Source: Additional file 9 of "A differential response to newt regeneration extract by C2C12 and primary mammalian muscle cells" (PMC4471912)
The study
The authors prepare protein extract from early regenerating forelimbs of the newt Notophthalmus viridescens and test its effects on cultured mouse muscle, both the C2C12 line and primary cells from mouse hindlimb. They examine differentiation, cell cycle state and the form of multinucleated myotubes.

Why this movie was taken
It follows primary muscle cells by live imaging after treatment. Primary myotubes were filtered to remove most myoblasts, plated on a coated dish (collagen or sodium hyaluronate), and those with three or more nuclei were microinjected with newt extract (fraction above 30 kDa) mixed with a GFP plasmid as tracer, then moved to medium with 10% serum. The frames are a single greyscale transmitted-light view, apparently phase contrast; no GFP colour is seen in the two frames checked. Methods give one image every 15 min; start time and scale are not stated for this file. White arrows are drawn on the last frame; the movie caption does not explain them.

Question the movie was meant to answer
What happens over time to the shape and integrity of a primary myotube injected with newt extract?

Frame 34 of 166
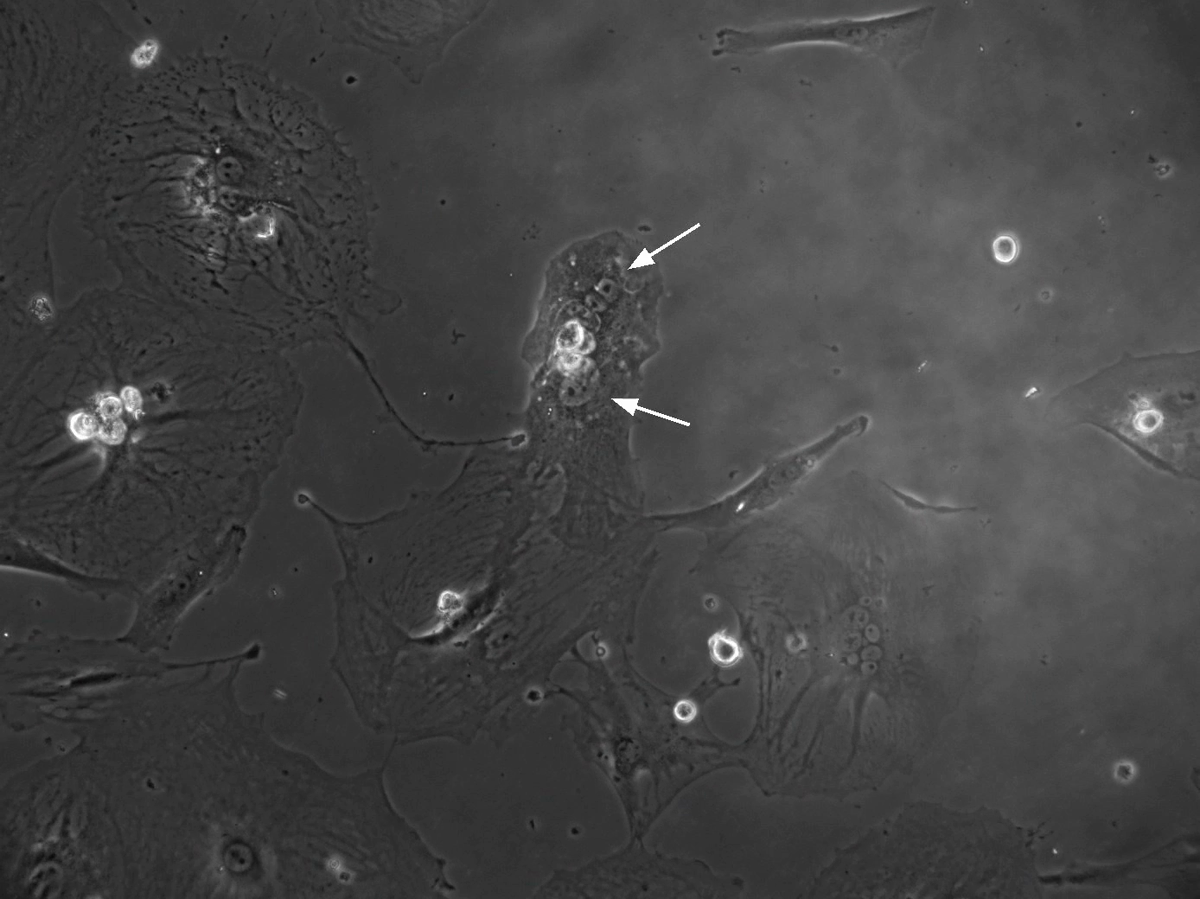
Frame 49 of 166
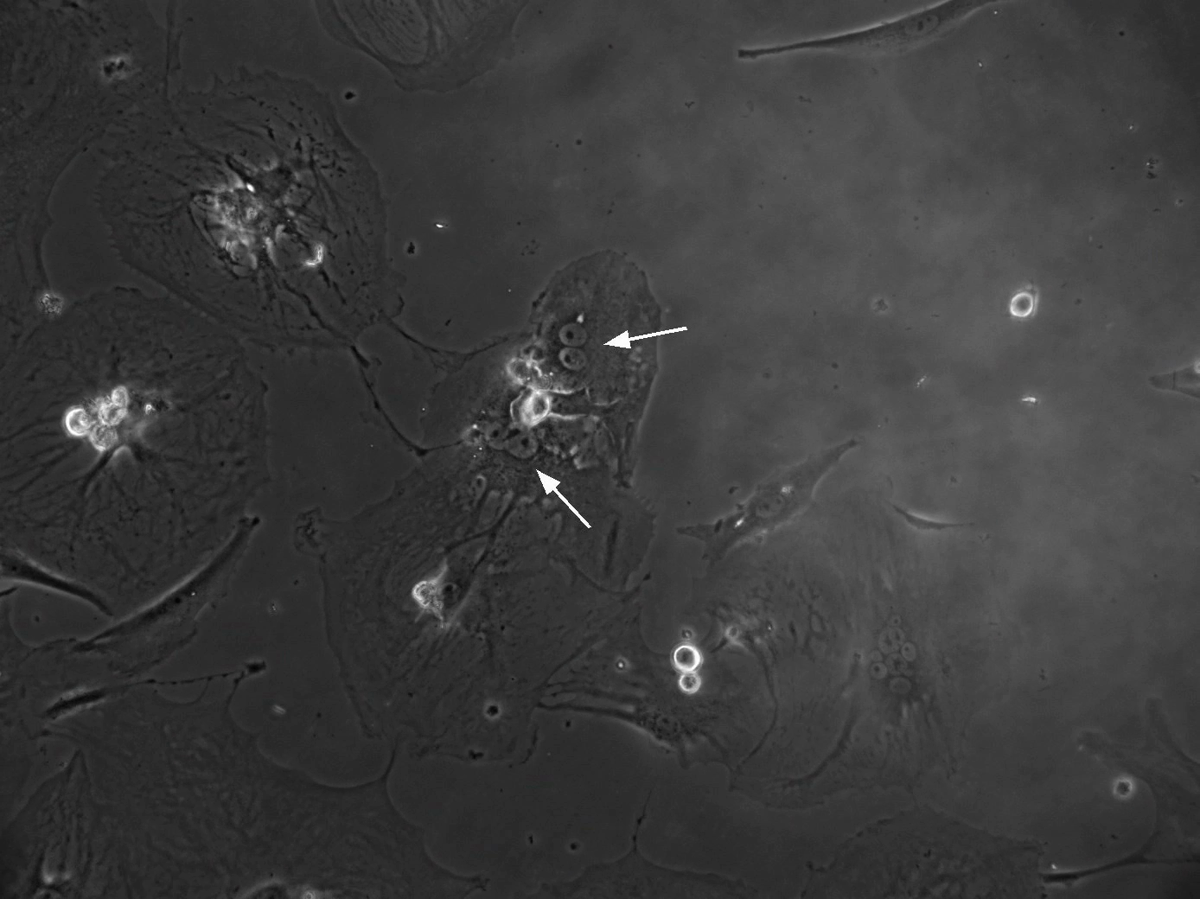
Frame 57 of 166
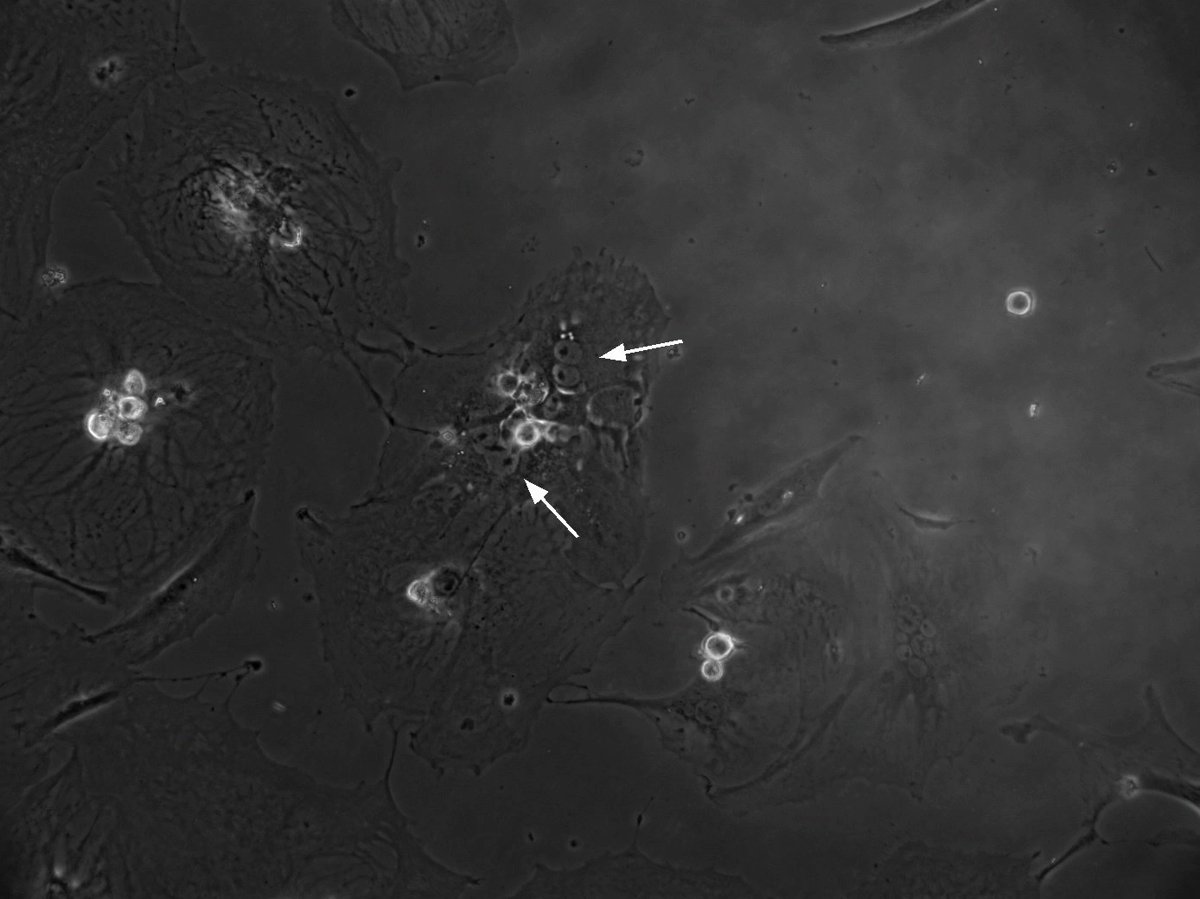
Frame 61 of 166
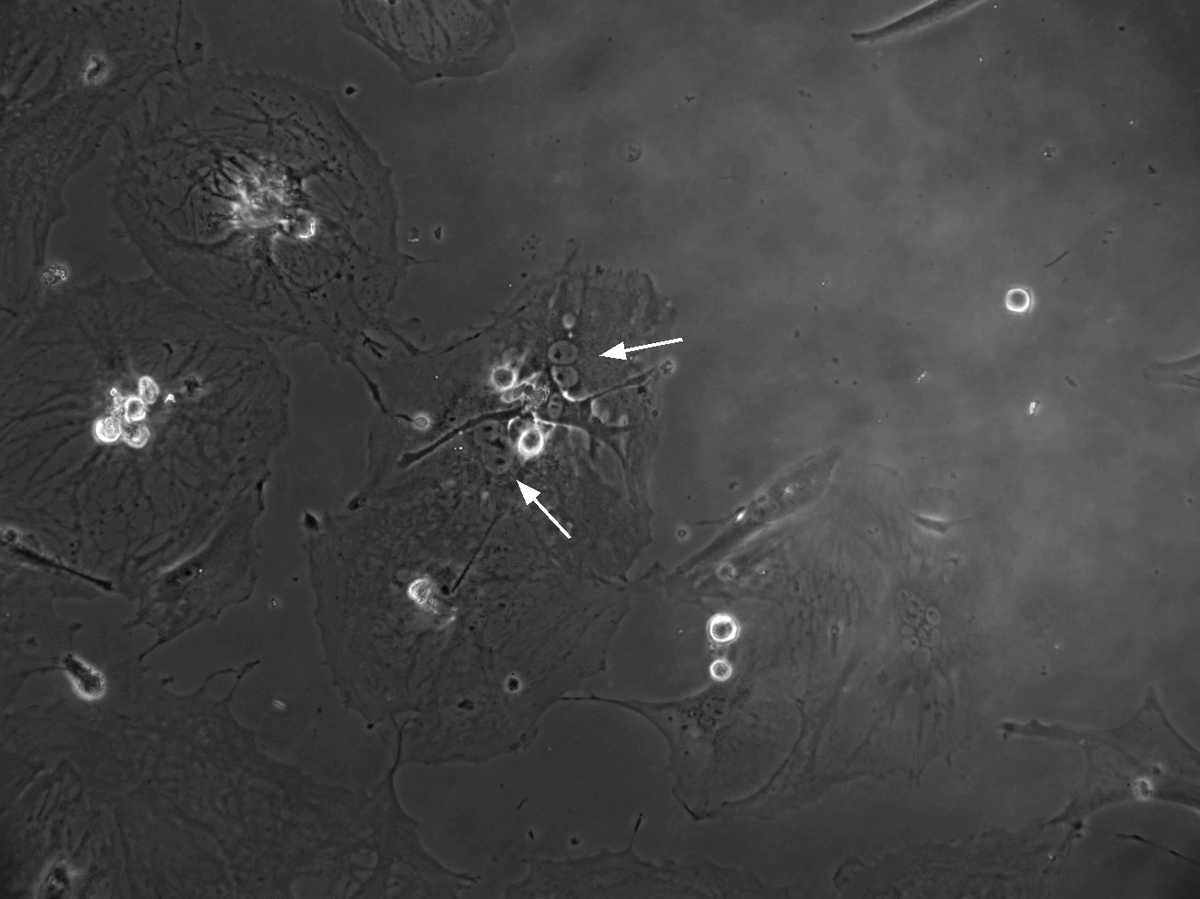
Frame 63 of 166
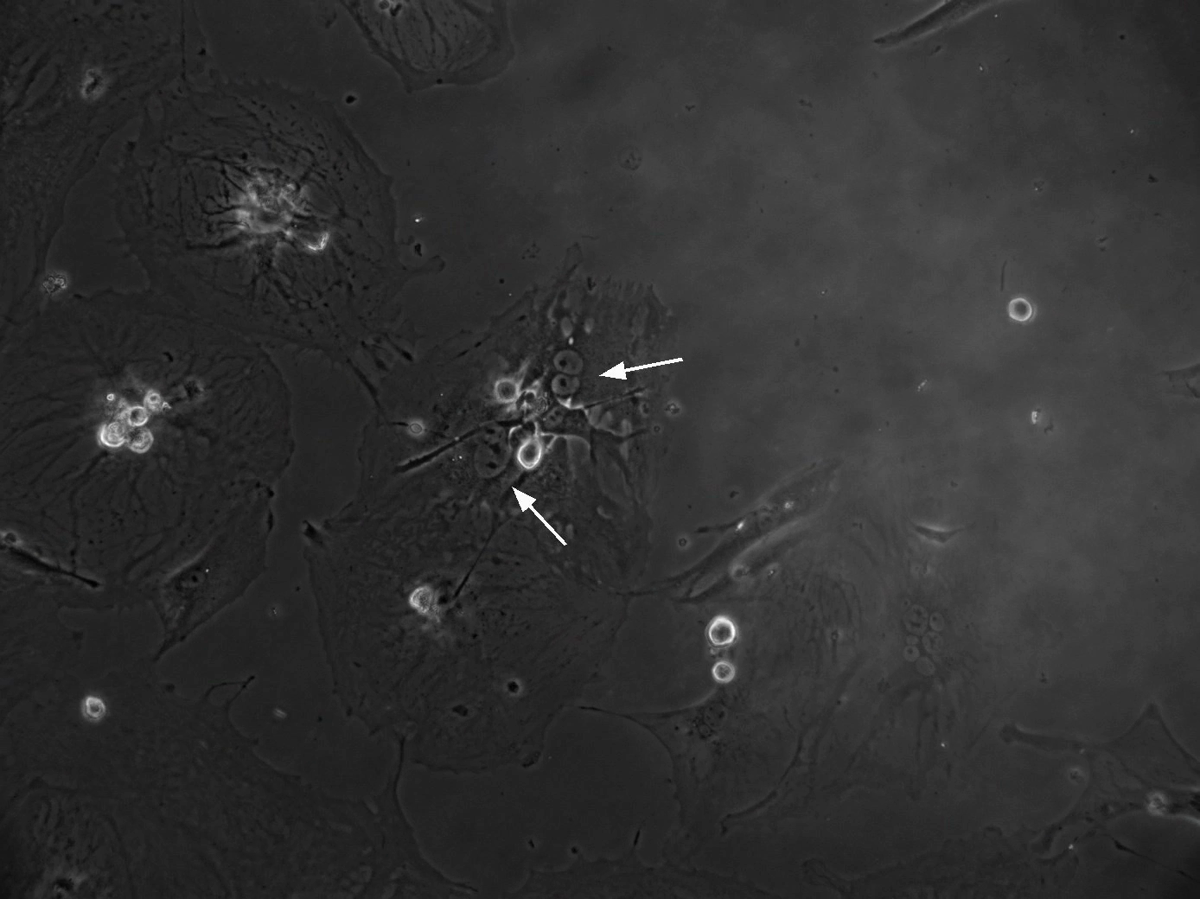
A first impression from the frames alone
Several apposed nuclear profiles seem to resolve into one large smooth nucleus. Seen: in the close-ups around frames 34 to 57 this site looks like two or three touching round profiles, each with a dark centre. By frames 62 to 76 it looks like one large rounded outline holding about three nucleoli. It is much larger than each upper nucleus and stays single to the end. Established: myonuclei normally stay separate, and nucleoli number does not give ploidy. Inference: a lobed nucleus may round up as confinement eases, nuclei may be stacked, or nuclear envelopes may fuse. Envelope fusion would be the unusual case and would alter how nuclei are counted in a 'fragment'.

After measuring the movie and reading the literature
Apparent nuclear fusion is probably one lobed nucleus
In one muscle cell, what looked like two or three nuclei merging is best read as one large nucleus, with three dark nucleoli, that folds into lobes and rounds up again several times.

This concerns one nuclear body in one cell. No envelope or DNA label is available, so a continuous envelope cannot be proved, and two stacked nuclei remain possible.

The first reader saw several nuclear profiles at the lower arrow become one large nucleus between frames 34 and 76. I inspected every frame from 27 to 166. The appearance is real: the body is lobed at 39-59 and rounder at 64-77. But lobing comes back. It is bilobed or overlapping at 79-112 and 115-130, smooth at 132-142 and notched from 144 to the end. Outline solidity follows this, from 0.89-0.91 at 54-58 to 0.87 at 125, 0.996 at 134-137 and 0.92 at 166 (drawn by hand once). A one-way merger should not do this. The middle nucleolus bridges the waist at 51-62 and later sits inside a smooth body.

I tested for a dark gap between the lobes, using the two separate upper nuclei as control. Straight lines were inconclusive: the control gap drops 36-38%, but only 3 of 11 target lines are low, and 8 drop 16-55%, many probably through nucleoli. A second test finds the brightest route between lobes. Its dimmest point is 0.95-1.10 of nuclear brightness in 11 of 12 target frames, against 0.74-0.89 in the control. Frame 125 fails (0.84); with a tighter mask 10 of 12 pass and 58 also fails (0.75). At 58 and 76 the surroundings are as bright as the nucleus, which weakens those values. Overlapping nuclei would also pass.

The best reading is one large nucleus that changes shape (about 75%). Stacked or touching nuclei are the main rival (about 20%), because a small round profile recurs over the larger one. Fusion in this window is unlikely (about 3%). The cause of the shape changes is untested; pressure from bright bodies is inferred. A neighbouring nucleus behaves similarly by eye, so nothing ties this to the extract.

The body is about 2.3-4.4 times an upper nucleus in area, which does not give ploidy. Its origin is unknown. The C2C12 cell appears to divide through mitosis, one possible route, but this is not seen in the primary cell.

Additional file 8 shows the large nucleus without comment. Figs 7-9 and Additional files 4 and 6 do not address it. The nearest opened paper reviews lobed and polyploid nuclei in other cells. What is left is one live example in a myotube, and a caution that nuclei counted from single phase-contrast frames can mislead.

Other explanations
1. Two apposed or stacked nuclei that overlap variably, about 20%. For: the recurring round overlapping profile and the low value at frame 125. Against: smooth outline with no border visible by eye at 132-142 and 157-163, and brightest-route values of 0.96-1.04 at 134, 137 and 163. Overlap would also erase a dark gap, so this is not excluded.

2. Envelope fusion during frames 34-76, about 3%. For: the first-noted transition. Against: lobing returns afterwards, and measured frames before it (54, and 58 with the wider mask) already lack a dark gap.

3. Focus or display artefact, about 2%. Against: rims and nucleoli are sharp in both states over many consecutive frames.

Origin of the large nucleus before it becomes visible: cannot tell. In 1 of 1 arrowed cell in the C2C12 movie, a four-nucleus cell rounds, loses nuclear outlines (50-52), forms two dark plates (53-55) and becomes two cells; large single nuclei are in view later. That looks like mitosis, but has no DNA label and is not seen in the primary cell.

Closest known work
Nearest opened: PMC5371643 (opened in part), a review of lobed nuclei including polyploid megakaryocytes. Same: one nucleus can be lobed, and lobing can accompany high ploidy. Differs: not skeletal myotubes. Left as new: one live example of reversible lobing in a primary mouse myotube nucleus, which is modest.

PMC516025 (opened in part): HL-60 lobulation ascribed to a flexible envelope and cytoskeletal force. Same: a mechanical idea. Differs: blood-cell differentiation.

PMC3926685 (opened in part): polyploidy through nuclear fusion in LAP2beta-depleted U2OS cells, proposed via delayed envelope reassembly after mitosis. Differs: not interphase fusion.

PMC2669054 (opened in part): live imaging of multinucleation by failed cytokinesis; origin only.

PMC6775114 (not opened, abstract): kinesin and nesprin at junctions of chained myotube nuclei; relevant to the apposed-nuclei rival.

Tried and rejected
Straight-line septum profiles: control consistent, but 8 of 11 target lines show drops of 16-55%, many probably through nucleoli, so inconclusive. Replaced by the brightest-route test, which favours continuity but has exceptions at 125 and 58, bright surroundings at 58 and 76, and overlaps with controls there. Frame 46 outline discarded. Outlines were drawn once by one observer, with no repeat error. Searches for nuclear fusion or giant nuclei in myotubes gave no close match in titles or abstracts. Time per frame was not derived.

